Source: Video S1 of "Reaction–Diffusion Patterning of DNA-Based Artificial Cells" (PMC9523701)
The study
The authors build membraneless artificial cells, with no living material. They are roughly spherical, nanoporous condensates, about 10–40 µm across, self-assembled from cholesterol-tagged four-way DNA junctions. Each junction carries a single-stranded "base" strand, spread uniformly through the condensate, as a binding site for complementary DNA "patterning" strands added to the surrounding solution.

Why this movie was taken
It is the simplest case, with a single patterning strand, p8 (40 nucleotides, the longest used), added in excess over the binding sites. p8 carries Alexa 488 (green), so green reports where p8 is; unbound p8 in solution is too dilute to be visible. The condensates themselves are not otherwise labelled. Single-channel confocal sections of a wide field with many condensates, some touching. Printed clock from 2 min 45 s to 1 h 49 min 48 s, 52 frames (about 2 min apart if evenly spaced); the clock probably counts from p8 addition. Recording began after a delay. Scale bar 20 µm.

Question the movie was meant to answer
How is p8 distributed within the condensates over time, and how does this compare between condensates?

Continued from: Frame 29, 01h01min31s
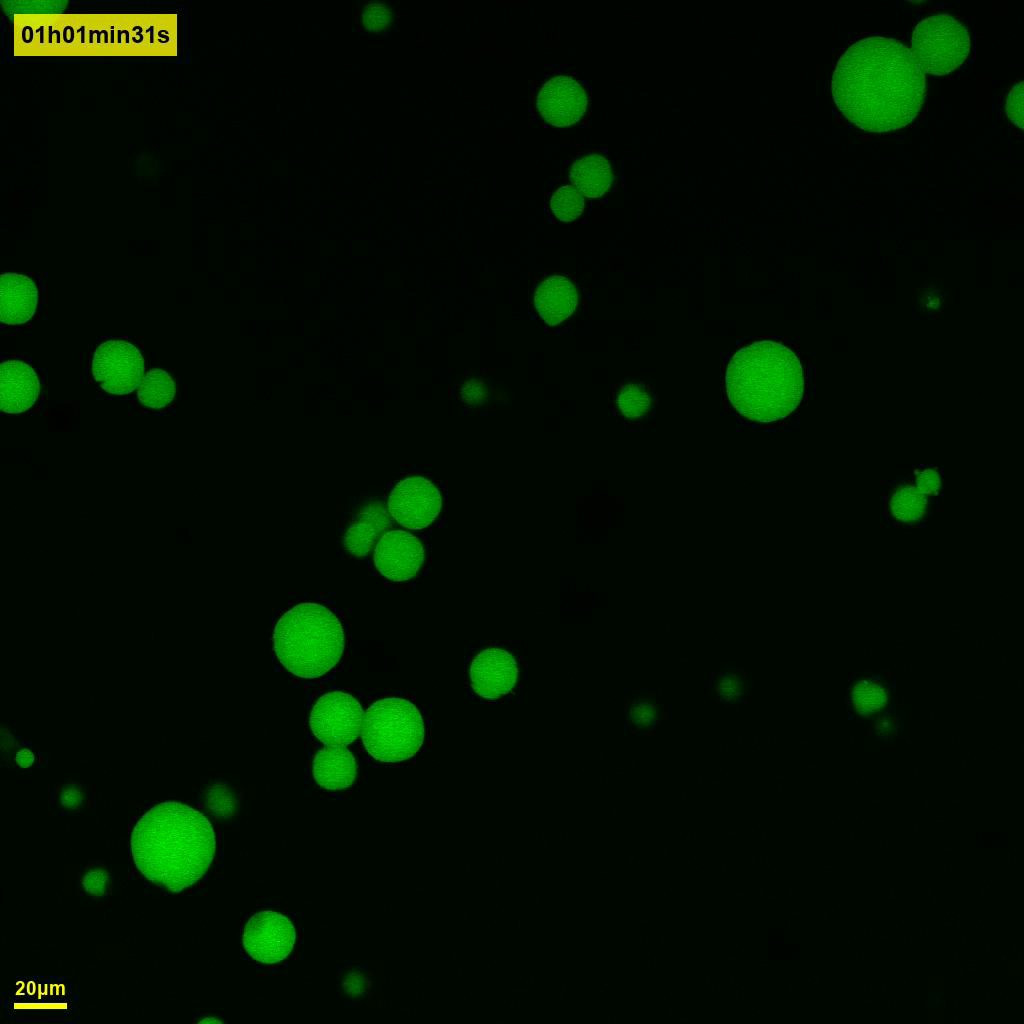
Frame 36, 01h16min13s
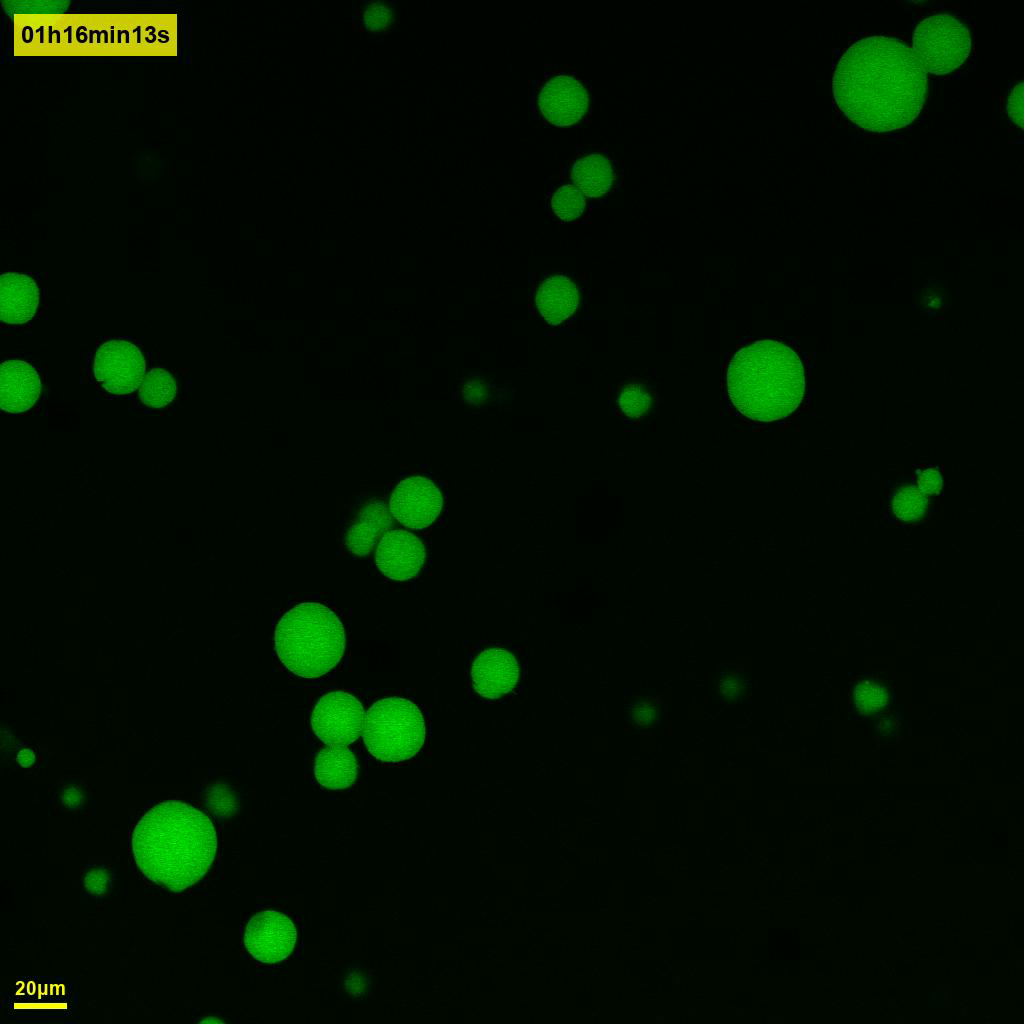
The p8 distribution stays at its plateau for another 15 minutes. Well-focused condensates of all sizes remain filled to the centre, with no new rim or core and no outward loss of signal. Half an hour has now passed since the largest condensate filled, which strengthens the case that accessible base strands are saturated and that p8 stays stably hybridised overall. With no competing strand to displace it, the ring-and-core pattern was only a transient stage of filling, and its timing depended on size. Many small sections continue to shrink and dim while others brighten, as the focus keeps drifting.

The triplet's necks, the touching contacts and a small notch in one condensate's edge neither round up nor heal, further supporting a gel-like network on this timescale.

The dark patch in one condensate still holds about three-quarters of the signal around it, so it is not filling late. During uptake, p8 advanced through that sector as fast as elsewhere while looking dimmer from the start, so the cause is probably shading, or fewer accessible base strands, rather than a barrier to entry.

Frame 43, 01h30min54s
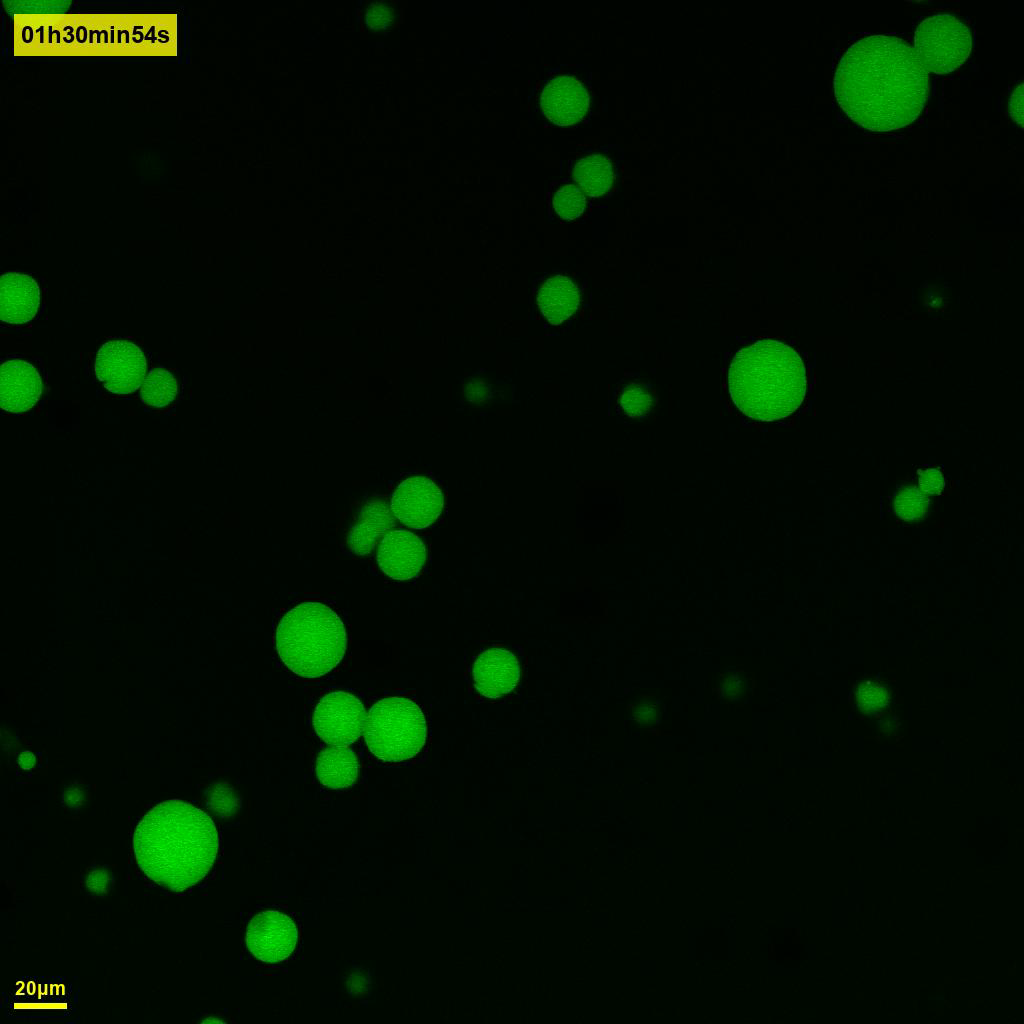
The p8 distribution does not measurably change over these 15 minutes where condensates are well focused. They stay loaded to the centre, and their signal neither climbs nor falls beyond a percent or two. About 45 minutes after the largest condensate filled, excess p8 outside is still producing no further measurable uptake, as expected if the accessible base strands are saturated and any unbinding is balanced by rebinding. This steady signal also shows little photobleaching, so the plateau is unlikely to be slow loading hidden by dye loss. Small condensates near the limit of focus keep dimming and narrowing, while a blurred neighbour of one large condensate keeps brightening, so those changes come from the drifting optical section.

The triplet's necks, the touching contacts and the edge notch keep their shapes, so the network still shows no relaxation or merging.

The dark patch in one condensate keeps the same contrast with its surroundings. That favours a local region poor in accessible base strands, or shading, over a delayed front.

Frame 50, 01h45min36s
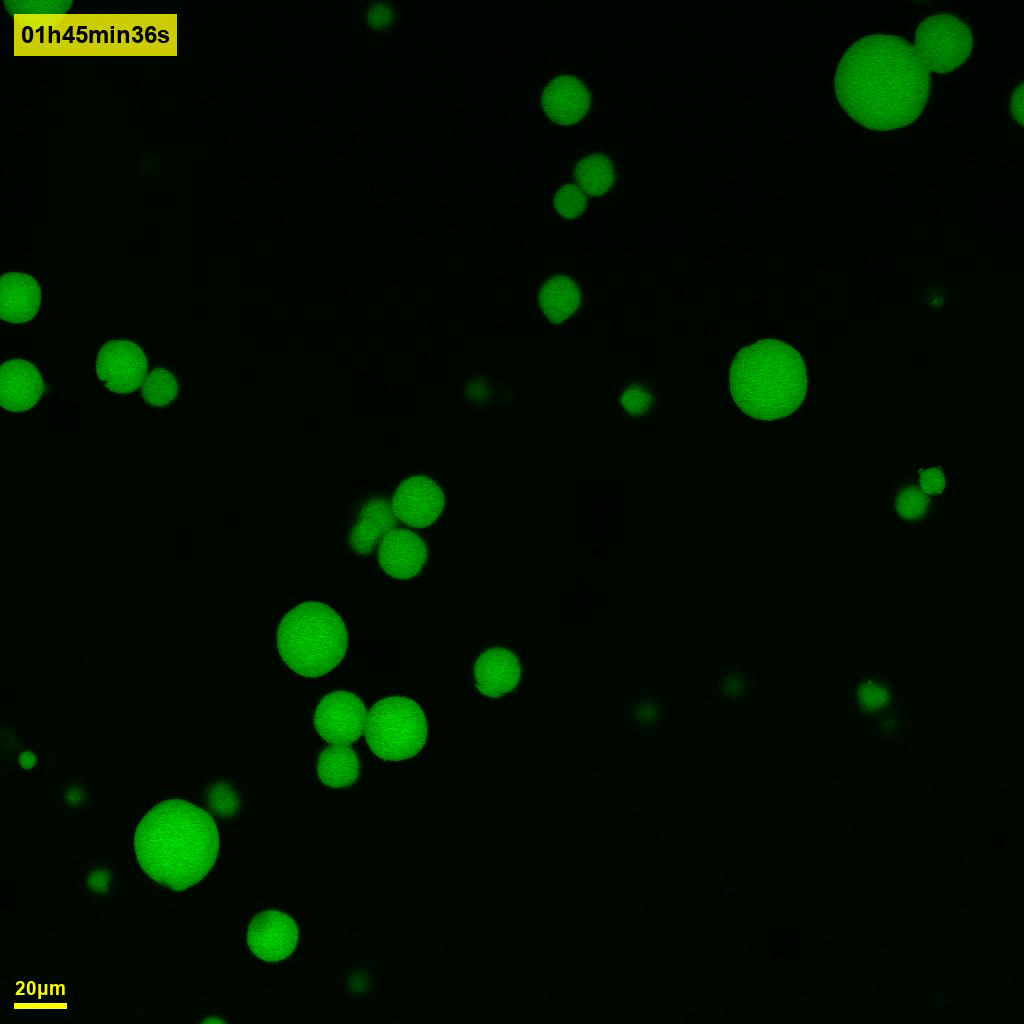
The p8 distribution remains at its plateau, with no resolvable net binding or loss in well-focused condensates. About an hour after the largest condensate filled, they still hold p8 through to their centres, and no rim or dark core has returned. This continues to fit saturated base strands and stable hybridisation overall. Small condensates keep shrinking and dimming in section, some by more than a tenth, while the largest widens slightly; that opposite pair of changes points to focus drift, not to p8 leaving.

Brightness helps compare condensates: the largest one and the smaller neighbour fused to it are both relatively dim, whereas well-focused condensates on the opposite side of the field are brighter across a range of sizes. The differences therefore follow location more than size, pointing largely to uneven illumination or detection rather than size-dependent p8 loading. On this evidence, size changed when condensates filled, not their final pattern.

The DNA network also keeps its necks, contacts and edge notch. The dark patch in one condensate holds a constant contrast, so it shows no late filling.

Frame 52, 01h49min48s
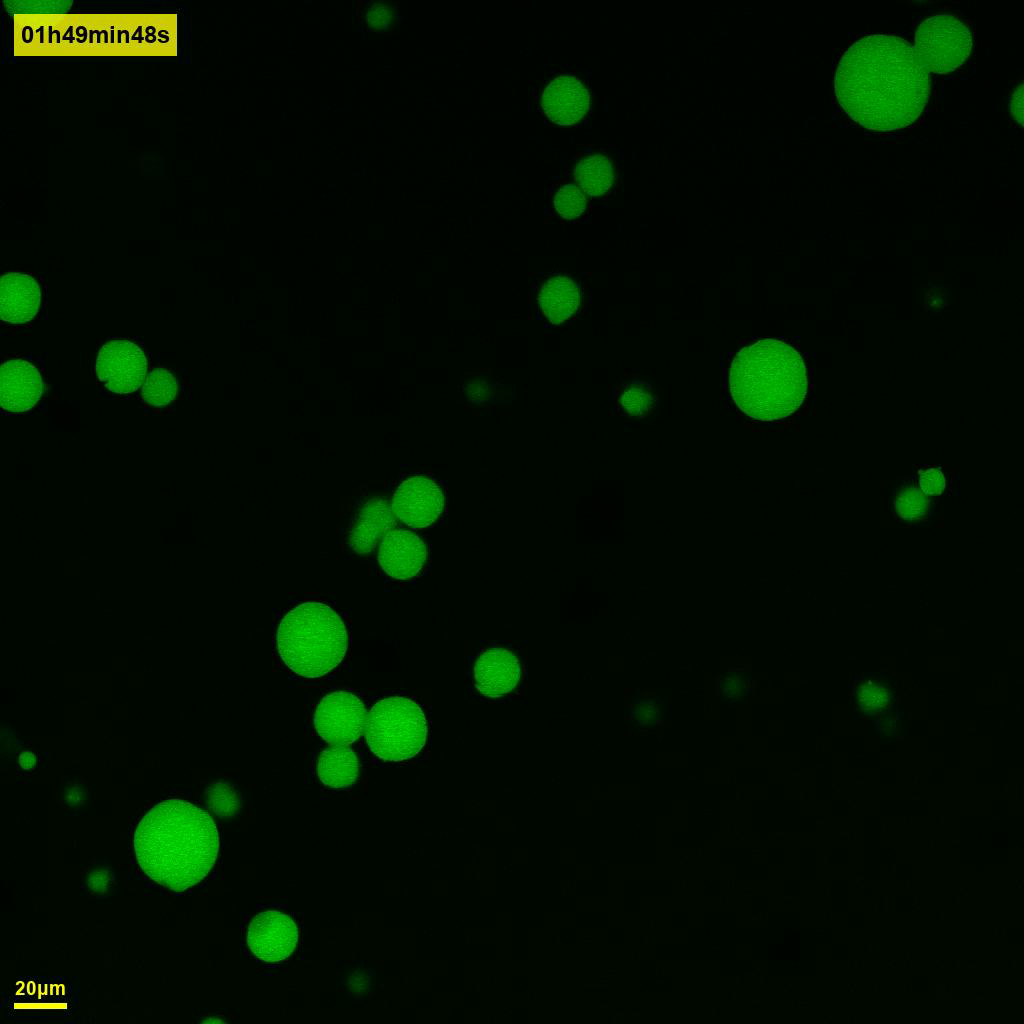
The p8 distribution ends the movie at its plateau: over these last four minutes no well-focused condensate gains, loses or rearranges signal beyond frame-to-frame flicker. More than an hour after the largest condensate filled, this still fits accessible base strands that are saturated and p8 that stays hybridised overall, although exchange between labelled strands would be invisible.

The dark patch in one condensate is as distinct as before; that spot is probably poor in accessible base strands or shaded by something in the light path. The DNA network also keeps its necks, contacts and notch.

Taken together, p8 entered every condensate sectioned near its middle as an inward front, giving a temporary rim and core, and finished sooner in smaller ones. The network swelled as it loaded and stopped swelling when it was full. With a single patterning strand and no competitor, nothing maintains the ring pattern, so condensates of different sizes reach the same filled state at different times.

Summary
These artificial cells are porous DNA networks without a membrane. p8 diffuses in through the pores and hybridises to base strands, so later strands must pass occupied sites to reach free ones. This probably makes loading an inward-moving front, as also seen for an RNA strand entering related DNA condensates (PMC11583213). At 2 min 45 s p8 marked only a surface rim; by 9 min the loaded band was about 2.5–3 µm wide, and by 15 min about 4–5 µm in nearly all condensates of 19–35 µm. By then many small condensates looked full, while the largest kept wide unlabelled cores. Those about 19–20 µm across filled by about 24–28 min, 24 µm by 32 min, and 35 µm by 45–47 min. In the fused triplet, fronts met in the necks and split the shared core. The network also swelled as it loaded: between 9 and 32 min the centres of fused lobes moved about 5–7% apart, then stopped. From about 47 min to 1 h 49 min 48 s, p8 stayed at a plateau, consistent with saturated, stably hybridised sites. Late in the movie many small sections shrank and dimmed while the largest widened and a blurred one brightened, so focus probably drifted upward rather than small condensates losing p8.

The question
P8 forms a temporary bright shell around an unlabelled core, then spreads through to the centre. Condensates sectioned near their middle follow this sequence and reach a similar, nearly uniform state; larger ones take longer. The movie answers this clearly for the distribution and order of filling: compare 2 min 45 s (rims), 15 min 21 s (small ones full, large ones hollow), 46 min 50 s (all filled) and 1 h 49 min 48 s (unchanged). It answers only partly whether final p8 density is equal, because focus and uneven illumination affect brightness, which follows location more than size. It cannot show free p8 or exchange between labelled strands, and recording missed the first minutes.

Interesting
1. Filling time rose roughly in proportion to diameter. In condensates of 24–35 µm the front advanced at about 0.3 µm per minute between 9 and 20 min and about 0.4–0.5 later. Diffusion through a growing loaded shell should instead slow at first and give a steeper rise with size. Slow surface entry, slow binding, or a loaded shell opened by swelling could contribute; a steady front with swelling is known when strands invade single-stranded DNA condensates (PMC12373509), a different material. I have moderate confidence in the steady pace and low confidence in its cause: sections away from the equator would distort band widths and make cores vanish early. Three-dimensional time-lapse, with varied p8 concentration and length, would test this.

2. Fused or touching neighbours moved about 4–7% apart at their centres while p8 loaded, and the triplet's spacing then held steady. Edge brightening cannot explain this, and focus drift is unlikely to. Bound, charged p8 may swell the network, by roughly a fifth in volume in the triplet if the expansion is equal in all directions. I am fairly confident of swelling, less so of its cause. An independent label on the junctions, with three-dimensional volumes and a non-binding strand as control, would test it.

3. The necks of the triplet, and of the largest condensate and its neighbour, were initially unlabelled inside, implying continuous DNA material, yet never rounded up. This could be fusion arrested by a gel-like network. I am fairly confident of continuity, less so of the mechanics. Photobleaching labelled junctions, and warming fused condensates to see whether they relax, would test it.

